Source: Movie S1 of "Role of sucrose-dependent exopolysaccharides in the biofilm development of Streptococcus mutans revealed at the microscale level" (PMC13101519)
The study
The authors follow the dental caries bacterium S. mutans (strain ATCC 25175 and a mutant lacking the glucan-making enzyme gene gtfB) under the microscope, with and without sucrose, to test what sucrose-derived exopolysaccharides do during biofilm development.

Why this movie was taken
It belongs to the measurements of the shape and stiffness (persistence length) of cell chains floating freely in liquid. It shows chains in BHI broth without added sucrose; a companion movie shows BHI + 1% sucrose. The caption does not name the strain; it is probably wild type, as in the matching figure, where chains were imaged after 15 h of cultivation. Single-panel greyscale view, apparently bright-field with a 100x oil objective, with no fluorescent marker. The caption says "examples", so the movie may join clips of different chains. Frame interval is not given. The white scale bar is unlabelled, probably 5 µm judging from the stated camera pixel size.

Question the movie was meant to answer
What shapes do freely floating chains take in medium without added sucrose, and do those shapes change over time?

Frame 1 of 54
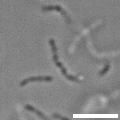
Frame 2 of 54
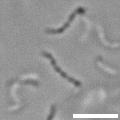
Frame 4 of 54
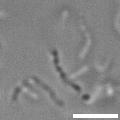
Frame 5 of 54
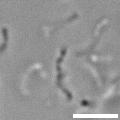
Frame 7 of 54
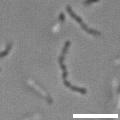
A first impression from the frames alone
A chain described as freely floating seems to pivot about a nearly fixed point. One point near the upper corner stays almost in place through the movie while both ends sweep several micrometres. The line joining the ends stays within roughly a quarter turn and never flips. A free chain should drift as well as rotate. Inference: one or two cells may be weakly held to the glass or to an unseen chain, without the glucan thought necessary for firm adhesion. If so, shape fluctuations measured on this chain are not those of a free polymer. A view re-centred on the chain is the main alternative.

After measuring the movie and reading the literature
A "free-floating" bacterial chain is actually pinned
In a movie meant to show tooth-decay bacteria floating freely without sugar, the one chain at the centre swings for about four and a half minutes around a nearly fixed spot while other chains drift past, so it is held there, probably by weak sticking to the glass.

What cannot be tested comes first: this crop has no height information, so what holds the chain is inferred, and there is only one sucrose-free chain to examine.

Streptococcus mutans grows as chains and, given sucrose, glues itself down with glucans. Movie S1 is offered as chains floating freely without sucrose. Its central chain, 1 of 1, does not float freely.

I traced it in 52 of 54 frames over about 265 s. The overlaid midlines form an hourglass. A point about 2.5 µm along a 6.1 µm chain stays within 0.5 µm of its mean in 41 of 52 frames and within 1 µm in all 52, against 6 of 52 within 0.5 µm for the upper tip. Its mean squared displacement hardly grows, from 0.20 to 0.41 µm² over 5 to 200 s. Free diffusion would give about 4-5 µm² in a single frame.

An hourglass could also come from a view re-centred on the chain: in its own centroid frame the chain has an even tighter node. The camera's fixed pattern decides the matter. It stays in place horizontally in 54 of 54 frames and vertically in 92 of 100 half-splits, and both tests recover a planted shift. In the companion movie with sucrose the chain wanders freely by the same kind of measure, although roughly segmented. Neighbours in Movie S1 also leave.

The best explanation is weak contact near that point, probably with the glass, and thermal swinging of the rest. The arms turn together. The lower tip often looks bright, which the authors equate with unattached, and the upper tip does not, but this measure overcounts.

Two parts of the first reading weaken. Staying within a quarter turn is compatible with slow random rotation, although a fall in angular displacement at long lags leaves some restraint possible. And the published stiffness used chains half this length, so it should be unaffected.

The biology is mostly ordinary. The paper shows sucrose-free adhesion and partly attached sucrose-free chains (Figs. 1a, 1d, S7a) and describes anchor cells. Confined motion of S. mutans on glass through reversible tethers is known at the nanometre scale (PMC5491521). Left as new are one example of a whole chain swinging about a node, and the point that the sucrose-free example is pinned while the sucrose example is free, so these two clips should not be compared for shape dynamics. Full-field raw data with height, or gentle flow, would identify the anchor.

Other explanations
Re-centred crop or stage following: about 1%. Against: fixed pattern in x and y rules out a moved crop; stage following would leave the camera pattern fixed, but no common drift of the neighbours is obvious by eye (not measured). Shape alone could NOT reject re-centring: placed in its centroid frame the chain shows an even tighter node (0.11 µm against 0.24 in the movie frame).
Unattached but settled chain slowed by wall drag: about 6%. Wall drag lowers diffusion a few-fold (established knowledge), against about 20-25-fold at one step and about 380-490-fold at 200 s.
Held by an unseen polymer, debris or chain instead of glass: about 18%. Nothing persistent is seen at the node; not excluded without height data.
Tracing artefact: about 1%; the node is visible by eye.
Multi-cell or elastic clamp limiting the angle: cannot tell.

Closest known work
PMC5491521 (passages opened): eight coccal strains including S. mutans LT11 and its antigen I/II-lacking mutant show confined Brownian motion on glass (amplitudes 6 and 95 nm, MSD exponents 0.07 and 0.18), explained by several reversible tethers. Same: S. mutans held on glass, confined sub-linear MSD (exponent 0.13 here). Different: nanometre vibration of adhering bacteria; in the passages read, no chain swinging several micrometres about one node.
PMC13101519 (source, passages opened): anchor cells and attachment in 0% sucrose; no swinging noted.
What is left as new: one example of whole-chain swinging, and the mismatch with the caption. Seven searches found no report of it; they cover titles and abstracts of open papers only.

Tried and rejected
Re-centring (rejected in x and y). My earlier statement that re-centring cannot produce such a node is withdrawn. Restricted angle as proof of a clamp (not supported). Hinge at the node (rejected). First bright-tip measure found 0/52 although tips are visible; replaced by a radial search, which itself overcounts. Left-edge dark object as a fixed reference (varies). Knock-on error in Fig. 1f (unlikely; chain is about twice the length used).

